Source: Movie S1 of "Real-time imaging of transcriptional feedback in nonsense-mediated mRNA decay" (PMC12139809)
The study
The authors use live imaging of human U2OS cells to ask whether a premature termination codon (PTC), which marks an mRNA for nonsense-mediated decay, has any bearing on transcription of the gene carrying it. A ponasterone A-inducible bidirectional promoter, integrated at a single genomic locus, drives two β-globin reporters in the same cell.

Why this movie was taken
Movie S1 is the control, construct WW, with wild-type β-globin in both directions. (In Movie S2, construct WP, the PP7-tagged copy carries a PTC.) One transcript has MS2 loops, bound by stdMCP-stdGFP (green); the other has PP7 loops, bound by stdPCP-stdmScarlet (red). Single panel, both colours merged. Transcription was induced with ponasterone A and imaged every 2 min; the printed clock runs from 00:00 to 24:00, apparently hours:minutes. No scale is given.

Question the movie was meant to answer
How does the signal of each colour at the reporter locus behave over time after induction, and how do the two colours compare?

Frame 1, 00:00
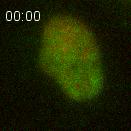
This U2OS nucleus carries one integrated reporter locus, where a bidirectional promoter can send RNA polymerase II outward along two β-globin genes. Ponasterone A activates an engineered ecdysone-type receptor at that promoter. As polymerases transcribe the loop arrays, the MS2 hairpins bind MCP-GFP and the PP7 hairpins bind PCP-mScarlet, so nascent RNAs still tethered to the gene should gather into one bright spot. Its brightness follows the number of loop-bearing transcripts present, and so reflects initiation, elongation and release together. If this is the WW control, both genes are wild type and neither mRNA should be a decay target; the pair then shows how far two equivalent genes sharing a promoter differ without a PTC.

At the clock's zero the locus looks silent or nearly so: no compact focus holds both coat proteins. Both proteins are instead spread through the nucleoplasm, with little signal in the cytoplasm, as expected for unbound protein carrying nuclear localisation signals. MCP-GFP is relatively stronger toward one end of the nucleus and PCP-mScarlet toward the other. A few faint PCP-mScarlet-rich patches lack an MCP-GFP partner, and are more likely uneven free protein or noise than transcription, though a weak site could be hidden in this background.

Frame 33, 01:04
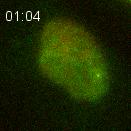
The reporter locus has switched on and is carrying nascent RNA. A compact MCP-GFP focus is already visible at 00:04 near one side of the nucleus, and it keeps roughly that place through 01:04, as expected for RNA tethered to a gene rather than a freely diffusing mRNA. If ponasterone A was added near clock zero, this is a very fast response: receptor binding, initiation and elongation into loops that lie in the 3' UTR, all within minutes.

MS2 output is uneven. The load climbs to a high at 00:40, then falls by more than half by 00:56 and is still low at 01:04, while the nucleoplasm stays similarly bright, which argues against bleaching. A group of polymerases probably initiated close together and their transcripts were then released, although the locus moving in depth could also dim it.

MCP-GFP dominates, but a faint PCP-mScarlet signal is repeatedly above background at the focus from about 00:16. The PP7 gene is therefore probably firing weakly within the first half hour. The broad PCP-mScarlet-rich patches elsewhere never sharpen, supporting uneven free protein.

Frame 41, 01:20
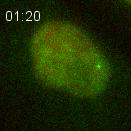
The locus is still making MS2-tagged RNA, and within these 16 minutes its load dips, surges and falls back. The MCP-GFP focus is almost lost at 01:08, is a diffuse haze at 01:12, peaks at 01:16 well above its 01:04 level, and by 01:20 is compact but only about as loaded as at 01:04. Polymerases may have paused and fired again, giving a surge of only a few minutes. A spot that spreads as it dims also fits the gene moving briefly out of the focal plane, so the dip is weaker evidence than the peak.

The nucleus itself turns and rounds up over this time, probably under cytoskeletal forces. The focus moves with it and stays near the same edge, as expected for RNA tethered to a chromosomal site. The main PCP-mScarlet-rich patch shifts in the same rotational sense, so it may be a lasting nuclear region with a different coat-protein balance rather than noise.

MCP-GFP still dominates the focus, with PCP-mScarlet staying at the faint level seen in the first hour, so the PP7 gene has not visibly stepped up.

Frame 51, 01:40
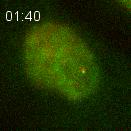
The locus now appears to be loading PP7-tagged RNA as its MS2 load falls, the best evidence so far that both β-globin genes are transcribed. The MCP-GFP focus is strong through 01:28. By 01:36 it is smaller and paler, with a PCP-mScarlet patch beside it, and by 01:40 that patch is brighter and the focus nearly white. MS2 transcripts were probably finishing and leaving while polymerases started in the other direction; a few kilobases take only minutes to transcribe, so 12 minutes is ample. Each direction may fire in its own bursts, which would make two wild-type genes differ at any instant.

PCP-mScarlet sits slightly to one side of MCP-GFP. Channel misalignment or movement between exposures could explain this better than physical separation of adjacent genes; focus changes or chance overlap with a PCP-mScarlet-rich region remain possible.

The nucleus shifts again, carrying the focus with it. The focus also ends somewhat farther from the nuclear edge, probably through rotation or deformation.

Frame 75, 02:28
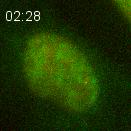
The locus stays active for another 48 minutes, but its MS2-tagged RNA dwindles while PP7-tagged RNA persists at a low level. The MCP-GFP focus weakens after 01:44, brightens briefly at 02:12, and by 02:28 is a faint point at the lowest load since induction began. The MS2 gene was probably initiating less often than its transcripts were leaving, with one short refill. In a related human β-globin reporter in U2OS cells, transcripts stay about two minutes at the 3' end before release (PMC4210818), so a gene that stops initiating should empty this fast.

PCP-mScarlet does not follow the 02:12 rise: its load stays roughly level from 01:56 through 02:28. A depth shift should move both signals together, so the MS2 decline is more likely a change at that gene. The PCP-mScarlet patch beside the focus shows best when MCP-GFP is weak (02:04, 02:28), always on much the same side, so bright MCP-GFP may simply hide it at other times.

The nucleus shifts and narrows, carrying the locus along. Its PCP-mScarlet-rich band persists beside MCP-GFP-rich areas, supporting a stable compartment, possibly nucleolar; a similar region near the locus could contribute to the adjacent patch.

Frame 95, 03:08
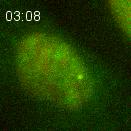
The MS2 gene stays nearly empty for half an hour and then reloads abruptly, while the PP7 gene hardly changes. From 02:32 to 03:00 the focus is small, holds little MCP-GFP, and carries PCP-mScarlet at its earlier low level. Between 03:00 and 03:04 MCP-GFP more than doubles, and it holds that level at 03:08. A cluster of polymerases probably reached the MS2 loops within a few minutes of one another, as in a single burst, rather than accumulating slowly; slower release alone could not fill an almost empty site so quickly.

PCP-mScarlet stays about level through the jump. Moving into focus should brighten both signals together, so a rise in MCP-GFP alone is good evidence that each β-globin gene initiates partly on its own, even from a shared promoter. The balance of the two RNAs therefore shifts because one gene changes, not because one replaces the other.

The compact PCP-mScarlet at the focus at 02:32 and 02:40 weakens my suggestion that a neighbouring protein-rich region explains that signal, and makes PP7 transcription likely. Elsewhere in the nucleus, a broad MCP-GFP-rich patch persists without condensing to a point, so it is probably a compartment holding free coat protein rather than a second gene.

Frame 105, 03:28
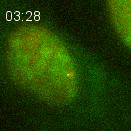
The locus passes from mostly MS2-tagged RNA to a mix with much more PP7-tagged RNA. At 03:12 the focus is strong and mostly MCP-GFP. From 03:16 MCP-GFP weakens, and PCP-mScarlet roughly doubles between 03:16 and 03:28, where a small core has a clear PCP-mScarlet patch beside it. MS2 transcripts were probably finishing and leaving while polymerases loaded the PP7 gene. This is the largest step in PP7 load so far, after three hours at a low level, so that gene may only now have entered its fully active state. Loss of masking by MCP-GFP may exaggerate the rise, but a depth shift alone should not move the two signals in opposite directions. With the MS2-only jump at 03:04, this supports partly independent bursting of the two genes.

The PCP-mScarlet patch lies toward the nuclear edge. The nucleus moves away from its neighbour, carrying the locus, yet the offset persists as this movement slows. That makes motion between exposures a weaker explanation; fixed channel misalignment or PP7 RNA spread around the gene remains possible.

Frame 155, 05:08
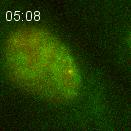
The locus swings from mixed output to MS2-rich output and then, within about 12 minutes, to PP7-rich output. Both coat proteins share the focus from 03:28 to about 04:08. MCP-GFP is strongest from 04:16 to 04:28, then falls by about half by 04:36 as PCP-mScarlet rises to a new high at 04:36 to 04:40. MS2 initiation probably slackened just as more polymerases loaded the PP7 gene. From then to 05:08 PCP-mScarlet stays high on most samples while MCP-GFP stays low apart from a brief return near 05:00. PCP-mScarlet lies in the focus itself, strengthening the case for partly independent bursts from two active genes, and a depth shift would not drive the two signals in opposite directions.

The PCP-mScarlet patch lies on the edge side of the focus at 03:28, but a broad patch lies on its interior side and toward the near nuclear pole by 05:08. If both are PP7 RNA, fixed channel misalignment cannot explain the reversal. The breadth of the later patch fits a neighbouring nuclear compartment, possibly nucleolar, equally well, so the reversal is weak evidence.

The neighbouring nucleus moves away, while this one changes shape modestly and keeps the locus near its edge.

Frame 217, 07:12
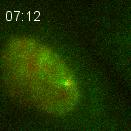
The locus spends most of an hour rich in PP7-tagged RNA and poor in MS2-tagged RNA, then changes over to rich MS2 output. From 05:12 to 06:00 PCP-mScarlet stays high while the MCP-GFP point is small and at 05:20 almost lost. PP7 RNA should leave within minutes of being finished, so a 50-minute phase implies that polymerases kept initiating on that gene. From 06:04 PCP-mScarlet declines, reaching a low near 06:24, and MCP-GFP climbs, leading clearly by 06:40 to 07:08. At 07:12 a bright core holds high loads of both. The two genes are thus out of step for part of this interval and together at its end, which fits bursts only partly coordinated by the shared promoter better than strict alternation.

At 06:52 and 07:12, MCP-GFP extends toward the nuclear interior and PCP-mScarlet toward the edge. The two RNA pools may spread in different directions around the gene, but locus movement between exposures could also separate them.

The broader PCP-mScarlet-rich patch toward the near pole is clearly separate from the focus at 07:12, which favours a neighbouring compartment, possibly nucleolar, over PP7 RNA clustered at the gene. The focus keeps its place near the nuclear edge as the nucleus shifts and its near pole broadens.

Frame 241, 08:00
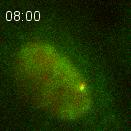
The locus keeps both β-globin genes active, and near the end of this interval both RNA loads climb to a shared high. MCP-GFP leads at 07:28, where PCP-mScarlet falls to about half for a single sample and is recovering by 07:32. The two are more nearly balanced from 07:36 to 07:48, then both rise together to 07:52 to 08:00. PP7 transcripts may have left and been replenished within minutes, but a dip of one sample could also be noise or depth. The joint rise fits frequent, overlapping initiation from a shared promoter, as when the same activator drives both directions at once; moving into better focus could add to it.

PCP-mScarlet lies on the edge side of MCP-GFP at 07:52, but by 08:00 it lies along the edge, toward the far pole. Locus or RNA movement around the gene, or motion between exposures, could produce this turn.

The nucleus shifts most between 07:52 and 08:00, and the locus ends close to its visible margin, probably through rotation or deformation; a flat projection cannot show contact with the lamina.

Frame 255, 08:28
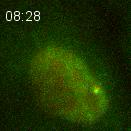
The locus passes through a low in nascent RNA and then refills, with both β-globin genes falling and recovering roughly together. The mixed focus shrinks by 08:04 and is a small, MCP-GFP-leaning point at 08:08. PCP-mScarlet is evident again by 08:16, while the focus is still small, and MCP-GFP is strong once more from 08:24. Transcripts probably left faster than polymerases replaced them, then initiation resumed in both directions, as a shared promoter might allow. A brief depth shift would also dim both, although PCP-mScarlet recovering before MCP-GFP hints at partly separate timing.

At 08:28 PCP-mScarlet again lies toward the far pole, as at 08:00. The nucleus drifts steadily, roughly across that offset, so simple drift between exposures explains it poorly; RNA spread around the gene or local locus movement remains possible.

The locus rides with the nucleus and stays close to its margin. The rounded PCP-mScarlet-rich region beside it, toward the near pole, stays separate, again favouring a nuclear compartment, possibly nucleolar.

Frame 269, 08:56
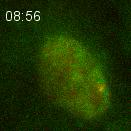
The locus passes from mostly MS2-tagged RNA to mostly PP7-tagged RNA, with an overlap in which it carries both. MCP-GFP dominates a bright focus at 08:32. By 08:40 a compact core holds both coat proteins, PCP-mScarlet is at its strongest around 08:48 to 08:52, and at 08:56 MCP-GFP has fallen to little more than half while PCP-mScarlet is almost unchanged. PP7 polymerases were probably loading before the MS2 transcripts had left, so the second gene did not need the first to fall silent. This again favours overlapping, partly independent bursts over strict alternation. The focus is blurred at 08:56, which could mean a depth shift, but the balance had begun to change while it was still sharp.

PCP-mScarlet lies toward the far pole at 08:28 but toward the nuclear edge by 08:52, so the two signals keep changing their relative positions, through RNA or locus movement or motion between exposures.

The nucleus shifts, and an MCP-GFP-rich strip now lies between the locus and the margin. The distance from locus to edge hardly changes, so the strip more likely reflects free coat protein moving in the nucleoplasm than the gene moving inward.

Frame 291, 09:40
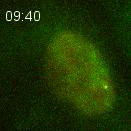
The locus refills with MS2-tagged RNA, then loses much of both RNA loads without clearly shutting off. MCP-GFP rises sharply by 09:04 and stays strong beside PCP-mScarlet through 09:20. By 09:28 the focus is orange around a small pale core, so MS2 transcripts probably left while PP7 transcripts stayed. A bright mixed core is back by 09:32, perhaps because new polymerases were already reaching the MS2 loops. This dip rests on one sampled moment, and movement between the two exposures could also cause it. By 09:40 only a small pale point remains. PCP-mScarlet fades most, suggesting PP7 transcripts are leaving faster than they are replaced, although a depth shift could shrink both signals.

From 09:04 to 09:32 PCP-mScarlet lies mainly toward the far pole, a steadier offset than before that may reflect where PP7 RNA collects. The locus rides near the edge as the nucleus drifts. The adjoining MCP-GFP-rich margin stays broad, which favours unevenly distributed free coat protein over another transcription site.

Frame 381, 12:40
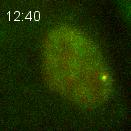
The locus returns to PP7-rich output and holds it for about 100 minutes, from 09:56 to 11:40, before swinging to MS2-tagged RNA. The small point of 09:40 was therefore a passing low, not the start of a shutdown. Through this phase PCP-mScarlet stays high on nearly every sample, with no sustained fall, while a smaller MCP-GFP point persists and almost disappears only briefly near 10:36. A transcript should leave within minutes, so the PP7 gene must have been reinitiating all along, probably from a long-lasting favourable state or from bursts too closely spaced to separate here. MS2 transcription continued at a lower rate.

Between 11:40 and 12:04 PCP-mScarlet falls by about 40 percent. MCP-GFP then jumps at 12:08, dominates through 12:12, and by 12:40 both proteins share a bright core. The promoter is still firing both ways after 12 hours, with no obvious decline.

PCP-mScarlet lies toward the far pole and interior at 11:40, but faintly toward the near pole at 12:08, so the steadier offset I noted by 09:32 did not last. The MCP-GFP-rich zone withdraws from the locus while the focus persists, supporting uneven free protein. The locus stays near the same edge as the nucleus shifts.

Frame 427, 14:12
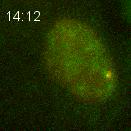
Both β-globin genes stay heavily loaded, and the MS2 gene produces its largest burst so far on top of a steady PP7 load. From 12:44 to 13:24 PCP-mScarlet leads on most samples, with a persistent smaller MCP-GFP core. At 13:28 MCP-GFP climbs sharply and peaks at 13:36, while PCP-mScarlet stays about as strong as before. MS2 polymerases were therefore probably added without PP7 transcripts leaving, so one direction can surge without taking output from the other. This is simultaneous firing, not a handover.

Both signals then fall to a shared low at 13:56 to 14:00 and recover together by 14:08. A brief pause at the shared promoter would do this, although a depth shift would also dim both. At 14:12 the locus again carries much of both RNAs. It still responds in both directions after 14 hours, so no adaptation is evident.

At 12:56, 13:12 and 14:12 PCP-mScarlet lies mainly on the edge side of the core. The cause of the offset remains unclear. The nucleus shifts only modestly, and the locus stays near its edge.

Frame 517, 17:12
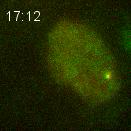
The locus loses most of its MS2-tagged RNA for about 45 minutes while PP7-tagged RNA stays loaded, and then refills. Both loads are high from 14:20 to 14:48. MCP-GFP then declines, and from 15:08 to 15:52 it is low on most samples, with PCP-mScarlet little changed. At 15:12 PCP-mScarlet forms the compact focus almost alone, but a sharp MCP-GFP point is back at 15:16, and MCP-GFP nearly vanishes again at 15:36 and 15:48. The MS2 gene was probably initiating rarely, with a few transcripts coming and going, rather than switched off throughout. A depth shift would not readily remove one signal and spare the other.

The weakness is reversible. MCP-GFP surges at 15:56 to 16:04, drops at 16:08 to 16:16, and after further ups and downs, including a brief low at 16:52, is strong again by 17:12. Such pulses of 10 to 20 minutes fit short bursts, each cleared soon after initiation slows. If this is WW, a gene without a PTC can lapse like this while its partner stays loaded, and the locus still responds after 17 hours.

PCP-mScarlet lies mostly toward the nuclear edge at 14:40 and 17:12, its cause still unresolved.

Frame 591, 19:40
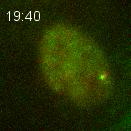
The locus goes from MS2-rich output into a low in which both genes are poorly loaded, then both refill together. MCP-GFP dominates the compact focus from 17:12 to 18:08 as PCP-mScarlet slowly declines. From 18:20 MCP-GFP falls by about half, and PCP-mScarlet reaches its weakest level since the first hours, staying there from about 18:32 to 18:56. The small remaining point is mostly MCP-GFP, so the PP7 gene comes closer to silence here than the MS2 gene. From 19:00 to 19:32 both signals climb back, PCP-mScarlet roughly tripling, and by 19:40 MCP-GFP is bright with PCP-mScarlet alongside.

Initiation in both directions probably slackened for half an hour and then resumed, as expected if activator or polymerase supply at the shared promoter dropped. The point stays compact and the nucleoplasm is unchanged, so a depth shift is a weaker explanation, though not excluded. Independent bursting is thus not the whole story: the genes can also fall and rise together.

PCP-mScarlet again lies toward the nuclear edge, clearest at 19:40. The nucleus has kept much the same orientation lately, so this recurring offset cannot separate RNA arrangement from channel misalignment.

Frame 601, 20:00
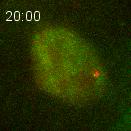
The locus hands over from mostly MS2-tagged to mostly PP7-tagged RNA within 20 minutes. The MCP-GFP-dominated focus of 19:40 is more balanced by 19:44, and by 19:52 PCP-mScarlet surrounds a small remaining MCP-GFP core. The two are closer to equal at 19:56, then at 20:00 PCP-mScarlet is strong and MCP-GFP is down to a faint point, one of its lowest levels since induction. MS2 initiation probably slackened, letting loaded transcripts finish and leave while PP7 polymerases kept loading. The MS2 gene is at least as close to silence here as at 15:12, so near-empty moments recur at this gene. The partial reversal at 19:56 could be a brief MS2 reload, but one sample cannot exclude movement or depth.

PCP-mScarlet lies toward the far pole at 19:52 and toward the edge at 20:00, so the offset still varies locally.

The nucleus shifts and widens away from its neighbour, carrying the locus. A second rounded zone, poor in MCP-GFP, becomes clearer in its far half and resembles the one beside the locus. Two such zones fit nucleoli that exclude free MCP-GFP, though no nucleolar marker confirms this.

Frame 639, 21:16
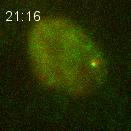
The locus stays PP7-rich until 20:36, then the MS2 gene reloads while PP7-tagged RNA remains about as plentiful as before. From 20:00 to 20:36 PCP-mScarlet is high beside a small MCP-GFP remnant that is almost lost at 20:28. MCP-GFP more than doubles between 20:36 and 20:40, drops at 20:48, is back at 20:52, dips a little at 21:00 and leads from 21:04 to 21:16. The MS2 gene was probably reloaded by closely spaced bursts onto a site whose partner kept firing. PCP-mScarlet shows no sustained fall, so this is a gain in one direction rather than a handover.

The 20:48 drop is informative but rests on one sample. MCP-GFP halves in four minutes and returns in the next four while PCP-mScarlet stays strong, which a depth shift would not readily explain. If it reflects RNA release, many MS2 transcripts stay at the gene for only minutes. That agrees with the roughly two-minute 3'-end dwell measured for a related β-globin reporter in U2OS cells (PMC4210818), and means the longer MS2-rich phases must involve repeated initiation.

PCP-mScarlet stays mostly on the nuclear-edge side, its cause unresolved. The locus rides with the shifting nucleus and still responds after 21 hours.

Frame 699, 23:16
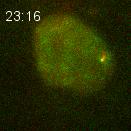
The locus goes through an MS2-rich phase, a shared high and another PP7-rich spell, without either β-globin gene clearly falling silent. From 21:24 to 21:52 MCP-GFP is strong on most samples while PCP-mScarlet drops by about a third, with a low near 21:44 to 22:00. PP7 transcripts were probably leaving faster than they were replaced while the MS2 gene kept initiating. PCP-mScarlet recovers at 22:08, the two are balanced through 22:28, and both peak at 22:32 to 22:36. MCP-GFP then falls back within minutes, and at 22:56 both are dimmer, perhaps partly through depth. PCP-mScarlet is strong again at 23:04 with MCP-GFP briefly low, and by 23:16 both are bright. The promoter still reloads both ways after 23 hours.

PCP-mScarlet turns from the edge side at 21:36 to lie along the edge, toward the far pole, from 21:56, while the nucleus barely rotates, and the two signals also move farther apart. This argues strongly against fixed misalignment. At 23:16 PCP-mScarlet forms a streak with MCP-GFP at one end, perhaps PP7 RNA spread beside the gene, or smear from locus movement. The nucleus rounds up, keeping the locus near its edge.

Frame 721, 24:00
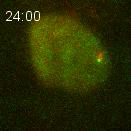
The locus runs one more short cycle and is still loaded in both directions when the movie ends at 24 hours. PCP-mScarlet leads at 23:24. By 23:28 it has fallen by about half and MCP-GFP has risen, and MCP-GFP stays dominant to 23:48 while PCP-mScarlet is a faint cap. At 23:52 PCP-mScarlet has recovered and MCP-GFP is lower; MCP-GFP is strong again at 23:56, and at 24:00 both are well loaded, side by side. MS2 transcripts probably loaded repeatedly over about 20 minutes, while PP7 RNA left and was then refilled. Opposite changes in the two signals argue against a simple depth shift.

Throughout, PCP-mScarlet keeps the same side, along the nuclear edge, as the nucleus drifts with little rotation, so this stretch cannot separate RNA arrangement from misalignment.

Across the day, both genes fluctuate repeatedly without lasting shutdown, and after the first three hours the two loads show almost no overall correlation: they rise apart, together and in opposition. If this is WW, that is the baseline for judging a PTC, though one merged cell cannot give mean outputs.

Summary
Ponasterone A activates a receptor at a single locus, where polymerases transcribe two β-globin genes in opposite directions. Nascent MS2 RNA binds MCP-GFP and PP7 RNA binds PCP-mScarlet, so the focus reports transcripts started but not yet released. The locus looks silent at 00:00. An MCP-GFP focus is visible by 00:04 and is high by 00:40. PCP-mScarlet is faint from about 00:16, becomes plain between 01:40 and 02:40, and roughly doubles between 03:16 and 03:28. Both loads then fluctuate for the rest of the day. The PP7 gene is well loaded with little MS2 RNA for 35 to 100 minutes at a time (05:12 to 06:00, 09:56 to 11:40, 15:08 to 15:52, 20:00 to 20:36). MS2 RNA leads around 03:04, 12:08, 18:00 and 23:40, and is greatest at 13:36, when PP7 RNA is also high. Both are low at 18:32 to 18:56. Single changes often take only 4 to 10 minutes, so the long phases imply repeated initiation; a related β-globin reporter in U2OS cells holds finished transcripts about two minutes (PMC4210818). The locus travels with the shifting nucleus, near its edge, and is still active at 24:00.

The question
After induction both signals fluctuate without lasting shutdown: compare 00:00 with 08:28, 17:12 and 24:00. MCP-GFP becomes strong first and PCP-mScarlet catches up by about 03:30. From then on the two loads are almost uncorrelated (r near 0, 95% interval about -0.2 to 0.2). Sometimes one changes alone (03:04, 13:28 to 13:36), sometimes they oppose (04:28 to 04:40, 19:40 to 20:00, 23:24 to 23:48), and sometimes they move together (08:04 to 08:28, 18:20 to 19:32). A depth shift should affect both, so the first two cases are the best evidence for partly independent bursting. Near-empty MS2 moments (05:20, 15:12, 20:00, 20:28) are brief. The compressed merge cannot give transcript numbers or absolute ratios. One cell of uncertain construct cannot show whether mean outputs are equal, or test a PTC effect; in fixed cells a related WW reporter is equal in both directions on average (PMC8664836).

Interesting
1. PCP-mScarlet often lies beside MCP-GFP (08:28, 24:00), in changing directions, and the gap widens after 20:00. In the study's other movie the offset also changes direction as that nucleus turns. Fixed misalignment is therefore unlikely to be the whole cause. PP7 RNA may spread around the gene, or the locus may move between exposures. I am confident of the offset, but not its cause. Beads, simultaneous two-channel imaging, swapped loops and DNA labelling would test it.

2. PP7 RNA starts weakly and takes about three and a half hours to reach its later level, while MS2 RNA is strong within 40 minutes. In the study's other movie, probably the WP cell, the order is reversed: PP7 RNA comes first and MS2 RNA is plain only after about 04:20. Weak detection of PP7 is therefore not a sufficient explanation, and each direction may become fully active at its own time. My confidence is low with one cell each. Separate-channel traces from many cells, a loop swap and two-colour RNA FISH soon after induction would test it.

3. The locus stays active near the nuclear edge all day, roughly an eighth of the nuclear diameter inside the visible margin. The periphery is commonly linked to repression, but active genes are found there too (PMC11914251). I am fairly sure of the position in projection, but cannot tell whether it ever touches the lamina. Three-dimensional imaging with a lamin marker, before and after induction, would show whether contact exists and relates to bursting.

